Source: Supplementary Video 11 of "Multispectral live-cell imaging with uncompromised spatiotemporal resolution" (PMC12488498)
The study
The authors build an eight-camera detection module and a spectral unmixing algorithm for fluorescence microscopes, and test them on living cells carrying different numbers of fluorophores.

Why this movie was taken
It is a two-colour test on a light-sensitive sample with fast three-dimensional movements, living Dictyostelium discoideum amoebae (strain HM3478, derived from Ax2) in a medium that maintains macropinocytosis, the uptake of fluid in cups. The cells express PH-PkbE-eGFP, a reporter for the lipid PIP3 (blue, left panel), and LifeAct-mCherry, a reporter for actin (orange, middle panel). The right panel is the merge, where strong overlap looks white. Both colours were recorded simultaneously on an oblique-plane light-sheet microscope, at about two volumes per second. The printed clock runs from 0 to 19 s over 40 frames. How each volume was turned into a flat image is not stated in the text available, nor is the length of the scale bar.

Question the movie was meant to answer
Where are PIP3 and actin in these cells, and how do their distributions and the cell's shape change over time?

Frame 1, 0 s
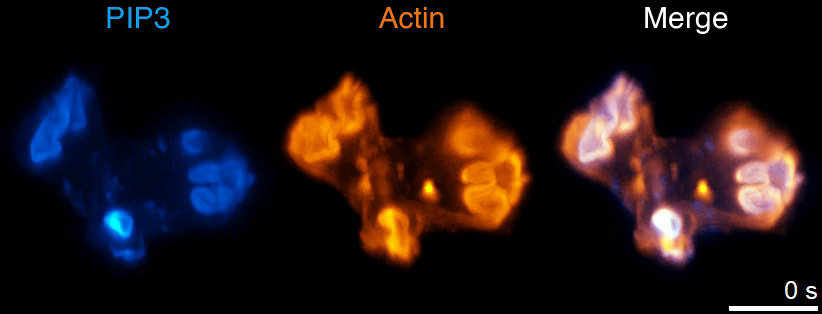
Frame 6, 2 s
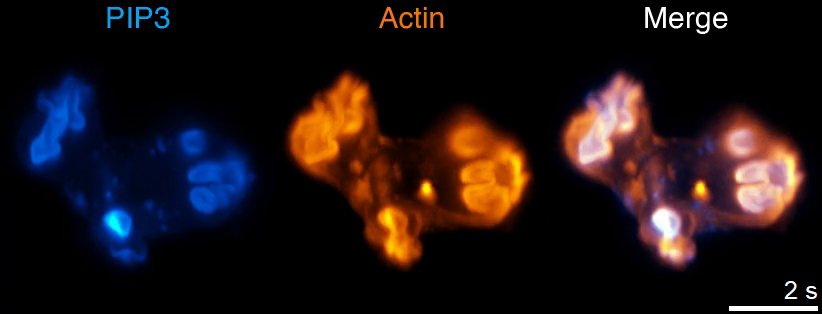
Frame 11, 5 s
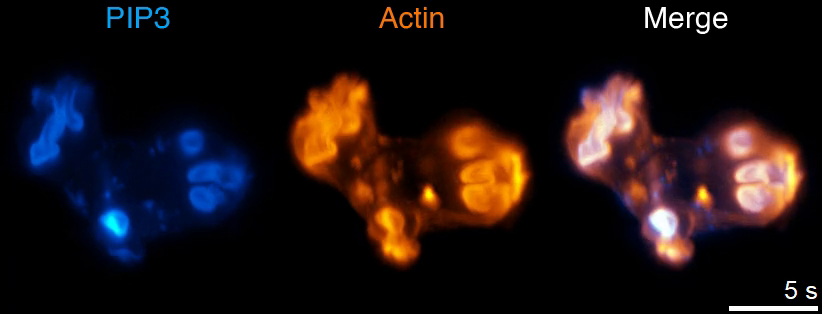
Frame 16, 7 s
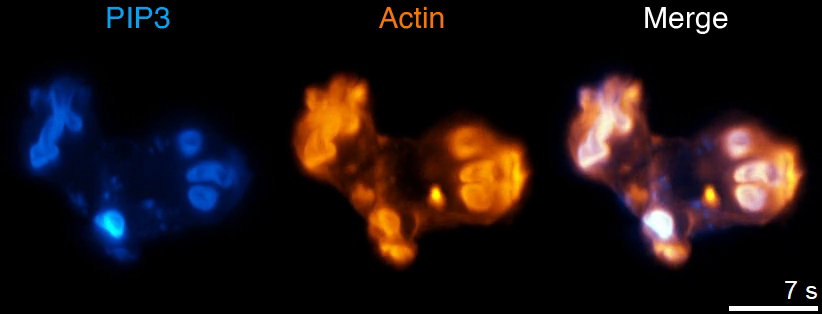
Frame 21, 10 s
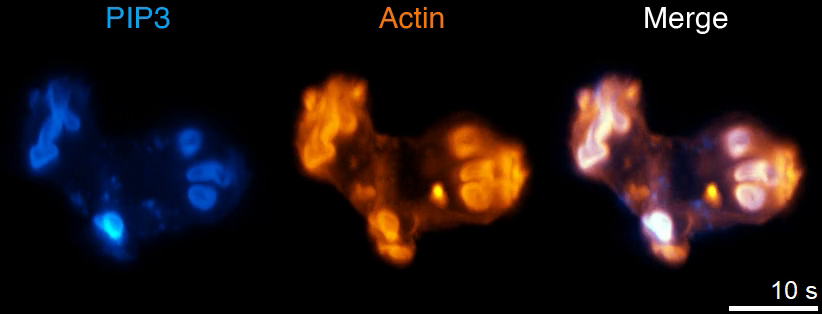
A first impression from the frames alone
One cup with a common rim appears to divide into two compartments from its inner end, while signalling membrane remains farther out. At 0 s two pockets share one outward PIP3 sheet and one actin-rich rim. The lower pocket becomes a smooth, separate PIP3 compartment at about 5-6 s. The leftover PIP3 lies outside it and fades, while rim actin stays strong. The notes weigh lip closure against failure of the outer cup. Established work (PMC7614961) also describes closure at the cup base, by stretching and delamination of the membrane, and the notes do not consider it. Inference: a bilobed cup may pinch off two vesicles at its base and abandon the outer cup wall, which then loses PIP3 and later actin. Sealing is not resolved in the flattened view.

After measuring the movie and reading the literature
A two-lobed drinking cup sheds its outer signal
In one two-lobed fluid-drinking cup of one movie, the signalling lipid disappears from the outer wall within about seven seconds and the actin there fades some seven seconds later, a sequence already described for this strain; where and when the cup seals cannot be seen.

Sealing cannot be tested here: there are no volumes, fluid dye or washout. What follows rests on one two-pocket cup in one movie.

Dictyostelium amoebae drink by raising cups around membrane patches of the lipid PIP3. The reader proposed that one cup divides from its inner end, pinching off vesicles at the base and abandoning its outer wall.

Much of the description holds. Two bright pockets start behind shared outward PIP3 and one actin-rich rim. Over about 6 s PIP3 outside the lower pocket falls roughly threefold on the display scale while the pocket stays constant, leaving it smooth and separate. Rim actin strengthens, then reaches half its level about 7 s after PIP3 does. Bleaching does not explain this, because neighbouring pockets keep their PIP3. Actin also declines elsewhere in the cell, so its late loss is not special to the rim.

Two parts of the title fail. First, no division from the inner end is seen (0 of 1 cup). A line between lower pocket and outer PIP3 already exists in the first frame, on 5 of 5 parallel axes, and does not become a widening cut before the fan fades; the outer PIP3 sinks and its limit moves inward. That early line also counts against my preferred account, since the pocket may already have been partitioned. Second, only 1 of 2 pockets separates: the upper stays joined to a small PIP3 ring to the end while the space inside narrows. A sharper drop at frames 12-13 falls on a compression rhythm.

The likeliest account, inferred at about 40%, is a lobed cup closing from its rim side with leftover PIP3 and then actin fading. Base closure, perhaps before the first frame, keeps 25%; an outer cup failing around closed pockets 22%; overlap in projection 10%. The mechanism is untested, so I cannot tell.

The source paper calls the movie cup closure and goes no further in the passages read. Figs 2-6 show other cells or optics; Supplementary Fig. 25 could not be opened. A study of the same strain, PMC7614961, describes every ingredient: lobed cups as overlapping arcs, several vesicles together, lip and base closure, residual PIP3 fading, and PIP3 lost before actin in failed cups. Splitting was counted in PMC5154761 and waist closure simulated in PMC8560551. Nothing shown here is new.

Elsewhere in this movie the bottom-left cup agrees on order only, and the top-left is ambiguous. No other movie can test it.

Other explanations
1. Base closure, then switching off of the outer wall (the reader's idea). About 25%. For: the frame-1 line, PIP3 left outside, strong rim actin. Against: the line does not deepen before the fan fades; no deepening or constriction seen; upper pocket not separated; published base closures leave a domain that can yield more vesicles, while this lower fan is gone in about 6-7 s. It could have happened before frame 1.
2. Pockets already closed, outer cup failing. About 22%. For: the frame-1 line on 5 of 5 axes, constant pocket PIP3; the commonest published failure is PIP3 fading, then F-actin. Against: the narrowing outer ring resembles closure.
3. Independent cups overlapping in projection. About 10%. For: volumes unavailable, projection method unstated; a line between pocket and fan could be overlap. Against: outer PIP3 around both pockets declines over the same seconds.
4. Bleaching, display or compression alone. About 3%. Against: pockets constant while outer PIP3 falls about threefold on the display scale.

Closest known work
Nearest: PMC7614961 (opened). Same strain HM3478 and reporters: lip and base closure, lobed cups as overlapping PIP3 arcs releasing several macropinosomes, residual PIP3 fading, failed cups losing PIP3 then F-actin, delamination at closure. Differs: lattice light-sheet volumes that locate closure. Left as new here: nothing shown; only a faster two-colour view of one example.
PMC7616836 (opened): review; cups split, fuse, fade and release one or several macropinosomes; a base closure followed by one that extinguishes the domain.
PMC5154761 (opened): 62% of cups arise by splitting (n = 152), including fragmentation into several daughters.
PMC8560551 (opened): simulations with closure at the waist then a second closure, and cup splitting.
PMC8355319 (abstract only): macrophage ruffle collisions with PI3K-dependent sealing; other cell type.

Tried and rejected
Sealing at frame 12-13: rejected, coincides with a four-frame compression rhythm. Actin-dark area as a closure signal after frame 19: rejected, inflated by fading actin. Fixed boxes late in the movie: replaced by drift-corrected boxes for the main cup. Bottom-left box mean, flat at 157 to about 145 for 21 frames: diluted by dark gap and pocket glow; replaced by the upper decile of the band. A single-axis estimate that the frame-1 line was shallow: corrected with five axes. Codec could not be read directly.

